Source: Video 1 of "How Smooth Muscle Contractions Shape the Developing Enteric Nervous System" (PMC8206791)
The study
The authors image the nerve network of the fetal gut wall at several ages, film it in live gut while the circular smooth muscle contracts spontaneously, model the gut wall mechanically, and grow gut with or without a contraction blocker.

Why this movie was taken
To see the network in living tissue during spontaneous motility. It shows an untreated embryonic day 14 chicken duodenum, stained with the vital dye 4-Di-2-Asp (grey), which labels nerve fibres and possibly glia. The network (myenteric plexus) consists of ganglia joined by inter-ganglionic fibres. The gut was held on a thin glass rod in its lumen, clear of the dish bottom, in oxygenated medium at 37°C, and imaged from below by spinning disk confocal, in a single plane without z-stacks. Single panel after a title card. Scale bar 100 µm. The printed clock (min:sec) reads 01:38 at the end; the methods state 1 image per second, which does not obviously match the roughly 300 distinct frames, so rely on the clock.

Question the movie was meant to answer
Does the nerve network deform during spontaneous contractions of the circular muscle, and if so, in which directions and by how much?

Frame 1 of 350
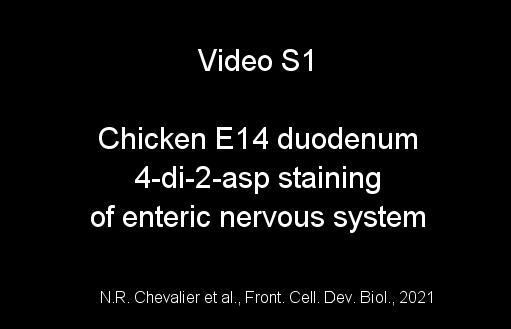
The E14 chick duodenum is a muscular tube with its own nervous system in the wall. Neural crest cells have by this age colonised the gut and sorted into the myenteric plexus, a mesh of ganglia (clusters of neurons and glia) joined by inter-ganglionic fibres, lying against the outer face of the circular smooth muscle. In embryonic chick gut, that muscle contracts spontaneously: other work shows calcium waves spreading from muscle cell to muscle cell through gap junctions, at first without any need for neurons. Each contraction shortens the muscle around the circumference. Because tissue is nearly incompressible, the wall must then thicken or lengthen, and a network bonded to it should probably be squeezed around the tube and perhaps stretched along it. The experiment asks whether the plexus really follows the muscle in this way, or is partly shielded by soft surrounding tissue.

4-Di-2-Asp, a vital dye, will mark nerve fibres and possibly glia. It reports where the network is, not whether neurons fire, and a single optical plane can lose ganglia that move in depth.

The tissue has not yet appeared: this frame is only a title card, so whether the muscle is resting or contracting cannot yet be judged.

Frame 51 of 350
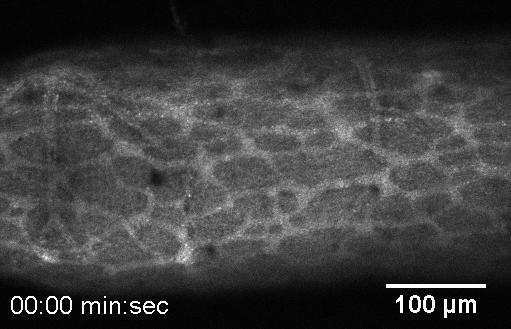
The myenteric plexus of the duodenum is now in view at 00:00, already a continuous net. Brighter patches where strands meet are probably ganglia, and the inter-ganglionic fibres joining them enclose darker, nerve-poor islands, where muscle and connective tissue presumably take up less dye. Many islands in the middle and toward one end are longer along the gut than around it, roughly 50-80 µm by 20-35 µm, whereas several near the opposite end are larger and rounder.

That anisotropy is what circumferential squeezing with axial stretch would produce, but it could equally be the resting architecture, set by growth or by fibres aligning along the gut, and one time point cannot separate these. At the end with the larger islands the outline tapers by about 10 µm over the last 40 µm, so circular muscle there may already be shortening, although a fixed taper would look the same. Toward the tube's flanks, curvature foreshortens the net and carries it out of the focal plane, so central meshes are the fairest gauge of strain. The middle and far stretches serve as the reference shape.

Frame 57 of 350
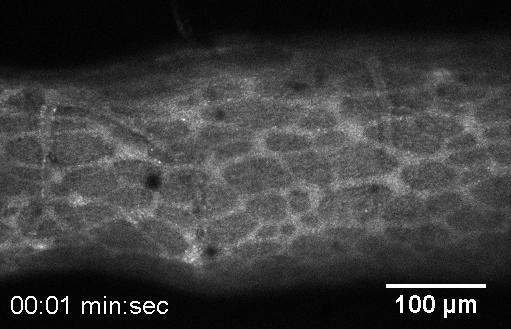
The circular muscle is contracting in one short segment, at the tapered end of the tube. That taper was probably the front of this contraction rather than a true end, because it deepens and spreads at once: within 1-2 s the segment narrows by about 15%, and the notch in its outline is still moving inward along the gut.

The plexus follows the muscle. Strands in this segment draw together around the tube by a similar amount, and its broad islands flatten into long lenses. Along the gut, recognisable ganglia either side of these islands move apart by roughly 10-20%, as expected if nearly incompressible wall, squeezed circumferentially, lengthens. Some ganglia also sharpen there, probably because the wall shifts into the single focal plane, so these strains are approximate.

The middle and opposite meshes hardly change shape but slide about 10 µm away from the constriction, probably pushed by the lengthening segment. They were elongated before any local narrowing, which favours resting architecture over contraction, though steady tone remains possible.

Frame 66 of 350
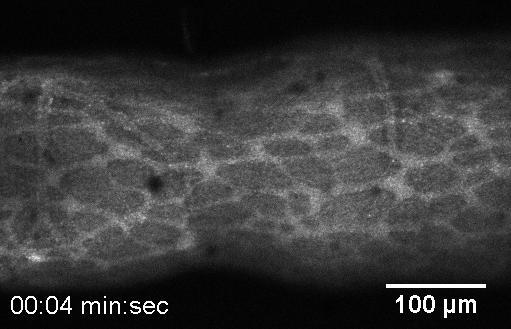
The contraction is a travelling ring: circular muscle at the next position shortens as the muscle behind it relaxes. Over about 3 s the notch advances roughly 140 µm along the gut, near 45 µm/s, while recognisable ganglia move only about 5-10 µm, so the contraction passes through the tissue rather than the tube sliding by. This fits excitation spreading between muscle cells. Other work found chick circular contractions independent of enteric neurons at E12 but under their control by E16 (PMC8874353), so E14 lies between the two and this movie does not test it.

The plexus records the passage. The first segment rewidens by about 15% and its meshes reopen, so that squeeze is rapidly reversible. In the middle, the outline narrows by about 20% and strands converge around the tube by about 10-15%. Ganglia on either side move oppositely along it, separating by roughly 5-12%. Near the notch, lower-flank fibres dim, probably because the wall moves out of focus, so circumferential strain there is uncertain.

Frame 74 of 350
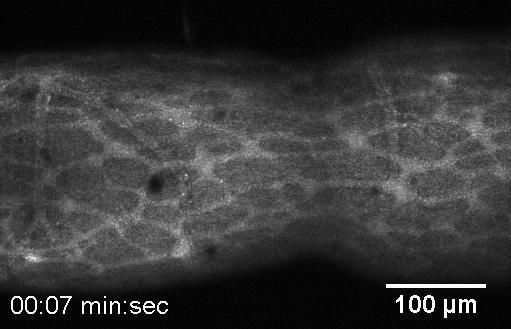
The ring of contracting circular muscle has moved on to the next stretch of wall. It advances steadily, about 110 µm in nearly 3 s (roughly 40 µm/s), slightly slower than my previous estimate, though locating the notch is imprecise. Where it now sits, the outline narrows by about 20%. Plexus strands converge around the tube by nearly a fifth and run nearly parallel along the gut. A ganglion on the lower side is drawn toward the midline and fades, so some of its motion is probably in depth.

Axial strain is smaller: ganglia flanking the new constriction separate by only about 3-7%. Much of the displaced wall probably thickens radially instead, which this single plane cannot measure.

Behind the ring, the muscle relaxes, the net rewidens around the tube by about 10%, and lower-flank fibres reappear, supporting my view that they had moved out of focus. Along the gut, however, neighbouring ganglia there come back together by only 1-2%. The plexus thus recoils promptly around the tube while most of its axial stretch is still held.

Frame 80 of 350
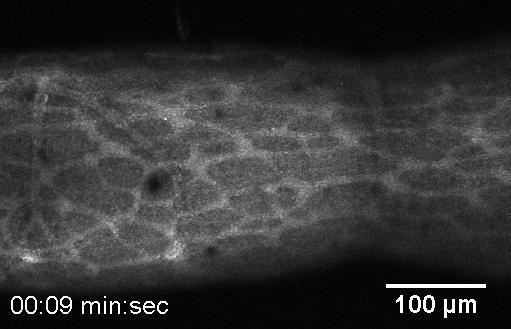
The ring of circular contraction keeps travelling, but more slowly: about 50 µm in roughly 2 s (near 25 µm/s), so this wave has lost speed since it crossed the first half of the segment. It now squeezes a segment whose meshes were broad and open moments ago. Two ganglia there draw together around the tube by nearly 20% and the neighbouring islands flatten, while a ganglion behind the ring and one ahead separate along the gut by roughly 8%. The outline beyond the ring is already beginning to draw in, so its front is broad.

Behind it, the relaxing muscle lets the wall rewiden by about 10%. Strands that had run parallel spread apart and a small rounded mesh becomes clear, but ganglia close up along the gut by only 1-2%, so axial stretch again outlasts the squeeze. Ganglia at the ring shift about 10 µm backward, against its travel, as expected if wall lengthens at the ring.

Axial strain again appears smaller than circumferential strain. Plexus near and ahead of the ring dims, probably by leaving the focal plane, so radial displacement remains unmeasured.

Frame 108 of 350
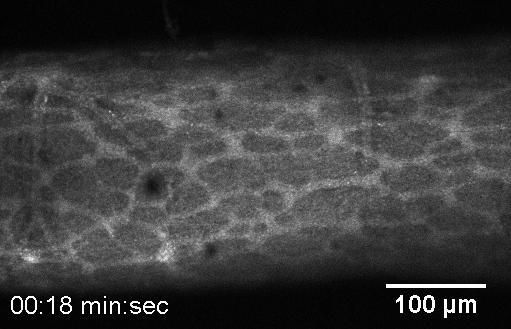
The contraction ring sweeps across the last stretch of wall and out of view, and the circular muscle behind it relaxes. The far 100-150 µm narrows almost together, within about 1.5 s, so the front either speeds up to above 100 µm/s or a broad stretch fires nearly at once. Relaxation there is in two steps: the outline is about half recovered by 13 s, holds partly narrowed, then reopens fully between 16 and 18 s, so some of this muscle keeps a weaker contraction for several seconds. No second ring appears up to 18 s, probably while the muscle cells recover excitability.

The plexus recoils with the wall: in this stretch, one island widens around the tube by roughly 20%, and two ganglia flanking another come about 10-15% closer along the gut. Ganglia in the middle shift about 10 µm back, and farther along about 20 µm, partly by 13 s and partly with the second step, while those where the ring first appeared barely move, so axial shortening accumulates along the relaxing segments.

Middle islands remain elongated without any ring nearby, which strengthens the case for resting architecture, although uniform tone is not excluded.

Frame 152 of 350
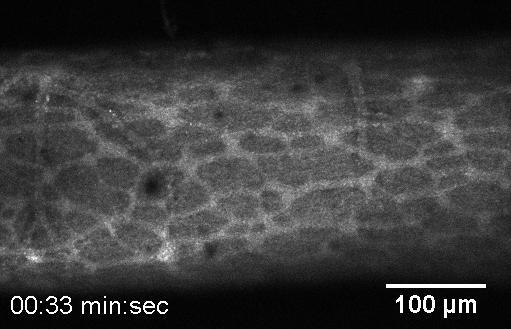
The circular muscle stays quiet: no contraction ring crosses this segment from 18 to 33 s, so the interval between waves here exceeds about 20 s. The outline barely changes, and the plexus keeps its mesh pattern and stays in focus.

The wall is still creeping along its length. Ganglia in the stretch the ring crossed last drift steadily by about 7-9 µm (near 0.5 µm/s) toward the segment where it began, those in the middle by only about 2-4 µm, and those near the starting segment hardly at all. The plexus between them therefore shortens by about 2-3%, while any matching circumferential widening is too small to measure confidently. This is probably slow viscoelastic recovery after the quick recoil, though weak longitudinal muscle tone or slippage on the rod could contribute.

The resting length is thus still drifting, so small axial strains depend on the reference time. Middle islands remain elongated, which further favours resting architecture.

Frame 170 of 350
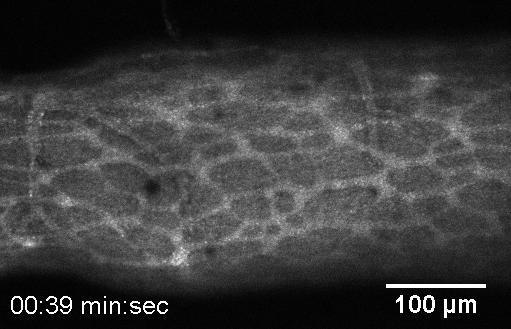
A second wave of circular muscle contraction is entering from the same end as the first, about 37 s after it, which fits a slowly repeating excitation; its origin may lie beyond the view. The muscle stays quiet until about 36 s. Between 37 and 39 s the wall at that end narrows by about 20%.

The plexus deforms with the muscle again. Two bright landmarks on opposite flanks there draw together by roughly 20%, and the islands between them flatten. Along the gut, one lower-flank ganglion at the constriction and its neighbour ahead separate by about 15%, within my estimate for the first wave. A double-edged strand running around the tube, a fibre bundle or perhaps a small vessel, also sharpens, probably as the wall shifts into focus.

Ahead, the middle plexus slides about 12 µm away from the constriction and the far ganglia about 8 µm, so the intervening net shortens by roughly 2-3%. This reverses the earlier slow creep and suggests that the lengthening segment compresses its relaxed neighbours.

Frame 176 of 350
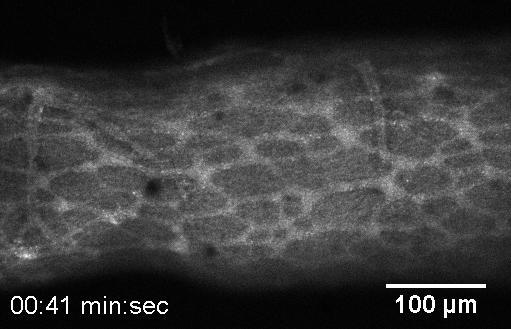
The second contraction ring is now travelling along the wall in the same direction as the first. Circular muscle at the next stretch shortens while the muscle behind it relaxes, and the notch advances roughly 100 µm in 2 s (about 50 µm/s), within the range of the first wave's early passage. That suggests a repeating, similarly conducted excitation.

The plexus again follows both phases. At the new constriction, ganglia on opposite flanks draw about 15-20% closer around the tube. The bright lower-flank ganglion dims, probably as it leaves the focal plane. Along the gut, ganglia just behind and ahead of the ring separate by roughly 8%. Behind it, the two landmarks squeezed moments ago move about 14% apart, and the double-edged strand running around the tube blurs, supporting the idea that the squeeze had brought it into focus.

Ahead, the still-relaxed plexus slides another 6-9 µm forward, its far ganglia at least as much as the middle ones, so the slight compression noted earlier does not grow.

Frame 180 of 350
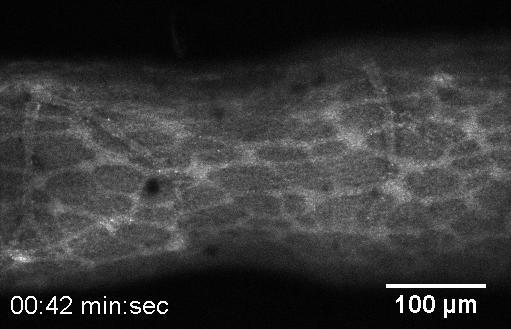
The second contraction ring moves into the middle of the segment: circular muscle there shortens while the muscle it has just left relaxes. The trough advances roughly 55-70 µm in 1.3 s, about 50 µm/s, essentially the same speed as in the last interval, so conduction is steady up to here.

The plexus turns from open to squeezed within this second. Middle islands flatten around the tube by about 15-20% and their bordering strands run closer together, while the outline there narrows by roughly 15%. The central ganglion shifts a few micrometres backward and the next large ganglia ahead 7-8 µm forward, so the net between them lengthens by about 7%, again less than the circumferential squeeze. More distant ganglia slide forward by a similar 7-8 µm, so the relaxed wall ahead is carried along with little added compression.

Behind the ring, strands on opposite flanks separate by about 10%, and a lower-flank ganglion, fibre and island regain focus, consistent with rapid recoil and return from a shift in depth. Along the gut the net behind stays stretched. Lower-flank fibres at the new constriction fade in turn.

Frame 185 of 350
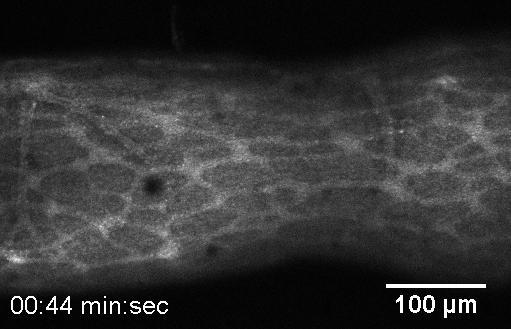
The second contraction ring leaves the middle and squeezes the next stretch of plexus: circular muscle there shortens while the stretch just behind relaxes. The trough advances roughly 110 µm in about 1.6 s (60-70 µm/s), faster than in the first half, mostly by crossing the middle quickly. The broad trough leaves the size of this quickening uncertain.

At the ring, strands and the two large ganglia on either side of the midline draw together by roughly 15-20%. The open net becomes nearly parallel axial fibres around flattened islands. Lower-flank ganglia and strands, and part of another double-edged strand running around the tube, fade, probably as they move in depth. Along the gut, the net around the ring lengthens by about 5-9%.

Behind it, ganglia shift backward by about 5-9 µm and the flanks reopen by about 10%, but that relaxing net shortens along the gut by only 1-2%. The far ganglia creep only 3-4 µm forward, so the lengthening is now accommodated mainly by backward movement of the wall behind.

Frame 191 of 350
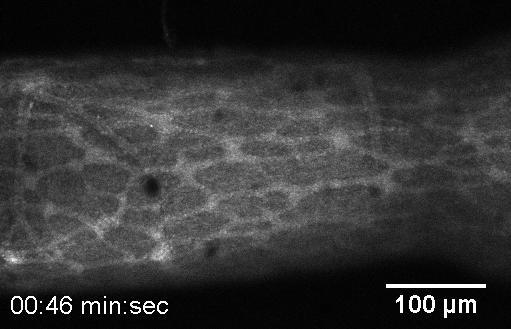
The second contraction ring reaches the last visible stretch of wall: circular muscle there shortens as the middle relaxes. The trough advances roughly 115 µm in about 2 s (near 55 µm/s), whereas the first wave needed about 3 s to cross the same stretch, though the trough is broad and now near the edge of view.

The plexus follows. A far upper-flank ganglion is drawn about 15 µm toward the midline and fades, probably as it moves in depth; strands draw roughly 15-20% closer around the tube, and a broad island becomes a lens. Ganglia along the gut there separate by only about 4%.

Behind the ring, the outline rewidens by about 10%, flattened islands reopen, and ganglia and the double-edged strand running around the tube regain contrast. Middle and far ganglia all shift 6-11 µm backward while the starting segment moves about 3 µm, so the far wall, previously pushed forward, is now probably pulled back by recoil of the relaxing net, which shortens by about 3%.

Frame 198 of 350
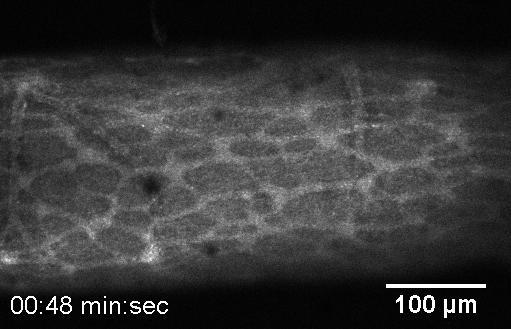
The second contraction ring slows as it crosses the far edge, to about 30 µm/s, and the circular muscle behind it relaxes. Plexus at the edge, still broad at 46 s, dims by 47 s and is drawn into nearly parallel axial strands by 48 s, when the trough has almost reached the limit of view and the last 50-60 µm of wall is still contracted. The first wave crossed this stretch far faster, so conduction or excitability there probably changes from one wave to the next.

Just behind it, the net reopens within about 2 s. The upper-flank ganglion pulled toward the midline last interval moves back out by about 11 µm and sharpens. The neighbouring lens-shaped island widens around the tube by roughly 20%, and lower-flank ganglia and strands reappear, supporting return from a shift in depth. Along the gut, ganglia at either end of that island barely change separation, so recoil here is mainly circumferential.

The far plexus shifts about 16 µm backward, the middle about 12 µm and the starting segment about 6 µm. The intervening net thus shortens by another 3% or so, repeating the cumulative axial recoil seen after the first wave.

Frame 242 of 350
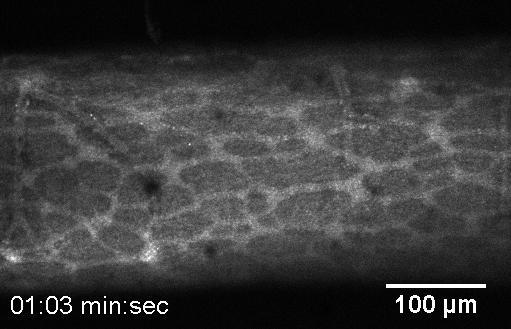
The circular muscle is in its second quiet interval. No third ring enters by 01:03, consistent with a wave period above 25 s, and the wall is still recoiling from the last squeeze. The far edge relaxes in two steps, as after the first wave: its outline half recovers by about 51-52 s, and the rest reopens after 53 s, when its dim axial strands return to focus as ganglia around open islands. Muscle there thus holds a weaker contraction for several seconds.

Along the gut, recoil has a fast and a slow part. Far ganglia shift about 18-20 µm backward, mostly by 55 s, including a quick step after 53 s in which the whole visible net moves back 2-5 µm as the far edge finally lets go; they then creep at under 1 µm/s. Over the whole interval middle ganglia shift 6-8 µm and those near the starting segment barely move, so the net between shortens by about 5%. Two far ganglia approach axially by nearly 10% while spreading about 5-10% around the tube, the reverse of the contraction strain. This supports viscoelastic recovery, though longitudinal muscle tone remains possible.

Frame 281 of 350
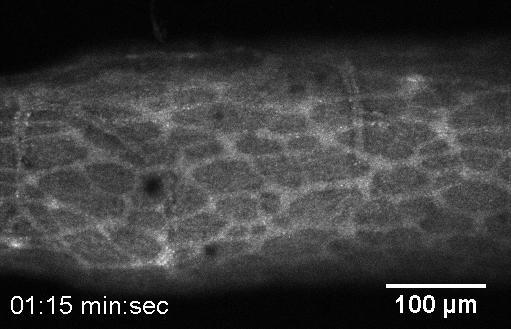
A third wave of circular muscle contraction enters from the same end, about 37 s after the second and matching the interval between the first two. That regularity, with a constant direction, points to a pacemaker-like source beyond the view, though three waves are few. In chick gut, waves become more regular and unidirectional at E14, as interstitial cells of Cajal start pacing the muscle (PMC9465477); whether they do so here is not shown.

The wall stays quiet to about 71 s. By 73 s, ganglia near the starting segment have slid about 7 µm forward before any clear local narrowing, so muscle just out of view is probably already contracting and pushing them. By 75 s the outline there narrows by about 15%. Landmarks on opposite flanks draw together by nearly 20%, and islands flatten. Two lower-flank ganglia separate along the gut by about 8%, less than the roughly 15% seen in the second wave. The double-edged strand running around the tube sharpens again, repeating the shift into focus.

Ahead, near ganglia slide about 14-15 µm forward and far ones 7-10 µm, so the relaxed plexus between shortens by about 3%, as before.

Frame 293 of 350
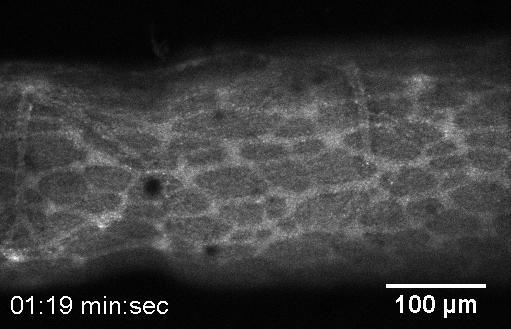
The third contraction ring travels along the wall in the same direction as the first two. Circular muscle at the next stretch shortens, narrowing the outline there by about 15-20%, while the starting segment relaxes and rewidens by a similar amount. The trough advances roughly 130 µm in nearly 4 s, at about 40 µm/s at first and 27 µm/s later, so conduction here is slower than in the second wave, which crossed the same stretch at about 50 µm/s.

The plexus is squeezed again where the ring sits: ganglia on opposite flanks draw about 10-15% closer around the tube, and the bright lower-flank ganglion dims, probably by moving in depth, as in the second wave. One lower ganglion rises about 8 µm toward the midline by 77-78 s and is nearly back by 79 s, so squeeze and recoil both take only seconds.

Along the gut, this ganglion shifts a few micrometres backward and those ahead 5-7 µm forward, lengthening the net between by roughly 7%. Farther ahead, spacing barely changes, so relaxed wall is carried along rather than compressed further.

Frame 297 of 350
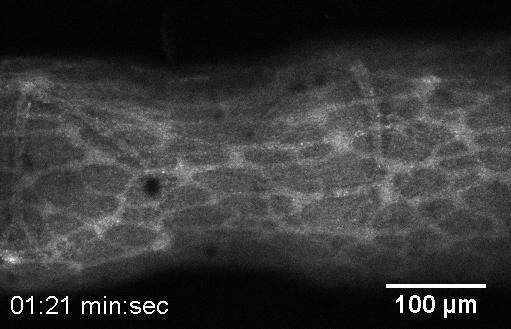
The third contraction ring moves into the middle of the segment: circular muscle there shortens while the stretch just behind relaxes. The deepest point advances only about 35-40 µm in 1.3 s, near 30 µm/s, but the front spreads ahead of it, so some 150 µm of wall is narrowed at once by the end. The middle is therefore recruited almost together rather than by a sharp ring, and my reading that this wave conducts slowly applies to the stretch behind it.

The plexus is squeezed progressively over this second. Central islands flatten around the tube by about 20%, two ganglia on either side of one draw together by roughly 15%, and strands on both flanks fade, probably by moving in depth. Along the gut, the ganglion just behind the ring stays put while those ahead shift about 9-11 µm forward, so the net between lengthens by about 6%.

Behind it, the lower outline bulges out again, and a lower-flank ganglion, its fibre and the adjoining island regain focus, again showing rapid recoil.

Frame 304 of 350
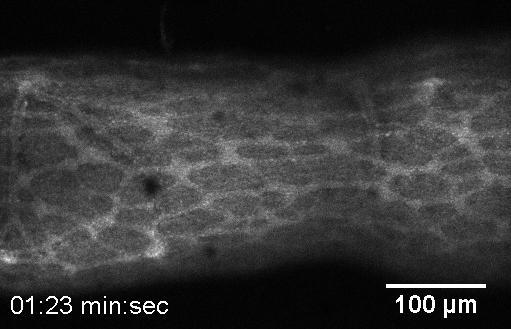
The third contraction ring leaves the middle: circular muscle in the next stretch shortens while the stretch just behind relaxes. The trough advances roughly 150 µm in just over 2 s (near 65 µm/s), the first 90 µm within about a second, so it crosses the middle much faster than the stretch before. The second wave also quickened here, though less, and the first wave hardly did, so any dependence on position is loose.

At the ring, the outline narrows by about 15%. The ganglion above the midline and the strand below it draw together by about 20%, leaving thin islands between nearly parallel axial strands. That ganglion dims, as do lower-flank strands and the double-edged strand running around the tube, probably by moving in depth. Along the gut, ganglia around the ring separate by only about 4-7%.

Behind the ring, the outline rewidens by nearly 15% and lower islands reopen and regain contrast. Ganglia there shift about 4-7 µm backward, while far ones move only about 3 µm forward, so the lengthening is again accommodated mainly by backward movement of the wall behind.

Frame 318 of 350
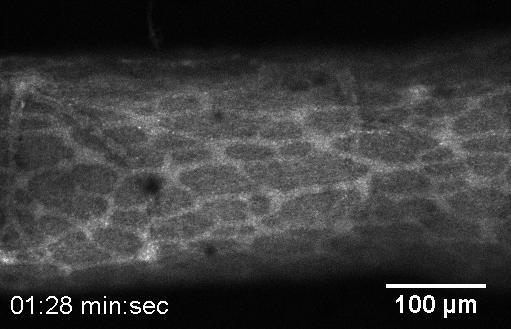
The third contraction ring enters the far stretch but dies out before the edge of view. Its trough first advances at about 35-40 µm/s, then by 86-87 s it stops at roughly the level of the far upper-flank ganglion, becomes shallower and relaxes in place, while the last 50-70 µm of wall stays wide and in focus. The first two rings squeezed that wall strongly, so excitation probably failed to conduct into it this time, perhaps because the muscle was less excitable; the movie does not show why.

The plexus follows. By 85-86 s the upper-flank ganglion is drawn about 14 µm toward the midline and dims, and its distance around the tube from the strand junction below shrinks by about 20%. By 88 s it has recovered roughly half that shift and sharpened. Axial separation there changes by only about 5% or less.

Behind the ring, a middle island widens by nearly 20%, and the double-edged strand around the tube and lower-flank strands regain contrast. Far ganglia shift about 18 µm backward, fastest between 86 and 88 s, middle ones about 12 µm and the starting segment little. The net between middle and far ganglia shortens by about 4-5%, again showing cumulative axial recoil.

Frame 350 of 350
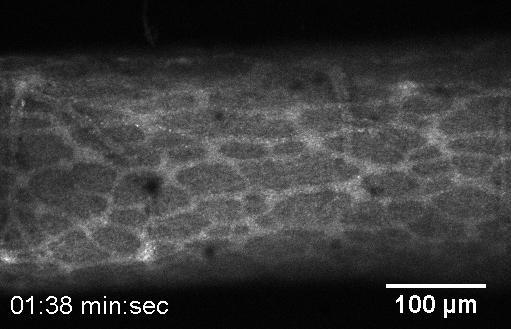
The circular muscle enters its third quiet interval and the far wall finishes recoiling. No fourth ring arrives by 01:38, as expected if the roughly 37 s period continues, since the next would be due near 01:50.

Far ganglia shift about 10-14 µm backward, mostly by 01:31, then barely creep. Those in the middle move about 5-7 µm and the starting segment about 1 µm, so the net between shortens by roughly 3%. The upper-flank ganglion returns outward by about 5 µm, the far net widens around the tube by about 5%, and lower far-flank meshes regain contrast.

Over three waves, the plexus thus deforms with its muscle: compared with rest, about 12-20% shortening around the tube and usually 8-15% lengthening along it (up to about 20% near the starting segment, less where the third ring faded), plus depth shifts this plane cannot measure. The squeeze reverses within seconds, but the axial stretch lags, fading over some 10-20 s. Repeated strain might mechanically cue neurons, glia or network alignment, but this movie cannot test that.

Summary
The myenteric plexus, a net of ganglia and inter-ganglionic fibres, deforms with the circular smooth muscle beneath it. In this E14 duodenum, contraction is a ring that travels always in the same direction. It is already entering at 0 s and enters again at about 37 and 74-75 s. The first ring leaves view by about 11 s and the second by about 49-50 s, but the third dies out at about 87 s, short of the far edge. Speed is mostly 25-60 µm/s, faster over short stretches. At the ring, strands converge around the tube and islands become lenses, while ganglia on either side separate along the gut. Relaxed plexus ahead is pushed forward; plexus behind usually reopens around the tube within 2-4 s, but its axial stretch fades over 10-20 s. The far edge stays partly contracted for several seconds after the first two rings. Islands in the middle stay elongated along the gut at rest, so this shape is probably architecture rather than contraction. The excitation may be myogenic: chick circular contractions are independent of neurons at E12 and controlled by them by E16 (PMC8874353). The movie doesn't test this, and the dye doesn't report neuronal activity.

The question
Yes, the plexus deforms at every contraction: direction is answered clearly, size fairly well in the plane. Compared with rest, it shortens by about 12-20% around the tube and lengthens along it, usually by 8-15%, up to about 20% near the starting segment and only about 4-7% where the third ring fades. Frames 57-80 (first wave), 170-198 (second) and 281-318 (third) show this; frames 108, 242 and 350 show recovery. At 42 s (frame 180) the constricted middle has flattened islands beside open ones ahead; at 98 s (frame 350) the middle has reopened. Values are averages over about 100 µm of net: single meshes may strain more, ganglia fade from the single plane, curvature distorts flanks, the resting reference drifts, and radial strain is unmeasured.

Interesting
First, the waves enter about 37 s apart, always from the same end, which suggests a pacemaker-like source beyond view. I'm confident of the timing, but three waves are few. In chick gut, waves become regular and unidirectional at E14 as interstitial cells of Cajal start pacing (PMC9465477). Longer, wider calcium imaging with tetrodotoxin, then with those cells blocked, could locate the source and test this.

Second, the far 100 µm behaves differently each time: the first ring crosses it at above 100 µm/s, the second slows to about 30 µm/s, and the third fails (frames 80-86, 191-198 and 310-318). The failure is clear; its cause is not. Changing excitability or coupling is one guess. The middle also conducts quickly in the second and third waves but not clearly in the first. Mapping calcium-front speed over many waves, then staining gap junctions at the same sites, would test it.

Third, circumferential recoil is fast but axial recoil is slow, and between 35 and 71 s the whole net also slides about 14 µm backward, against the waves, with little change in its spacing. The motion is clear. It could reflect viscoelastic recovery, longitudinal muscle tone or slippage on the rod. Stretch-relaxation tests with and without a contraction blocker, plus markers on the rod, would separate these.

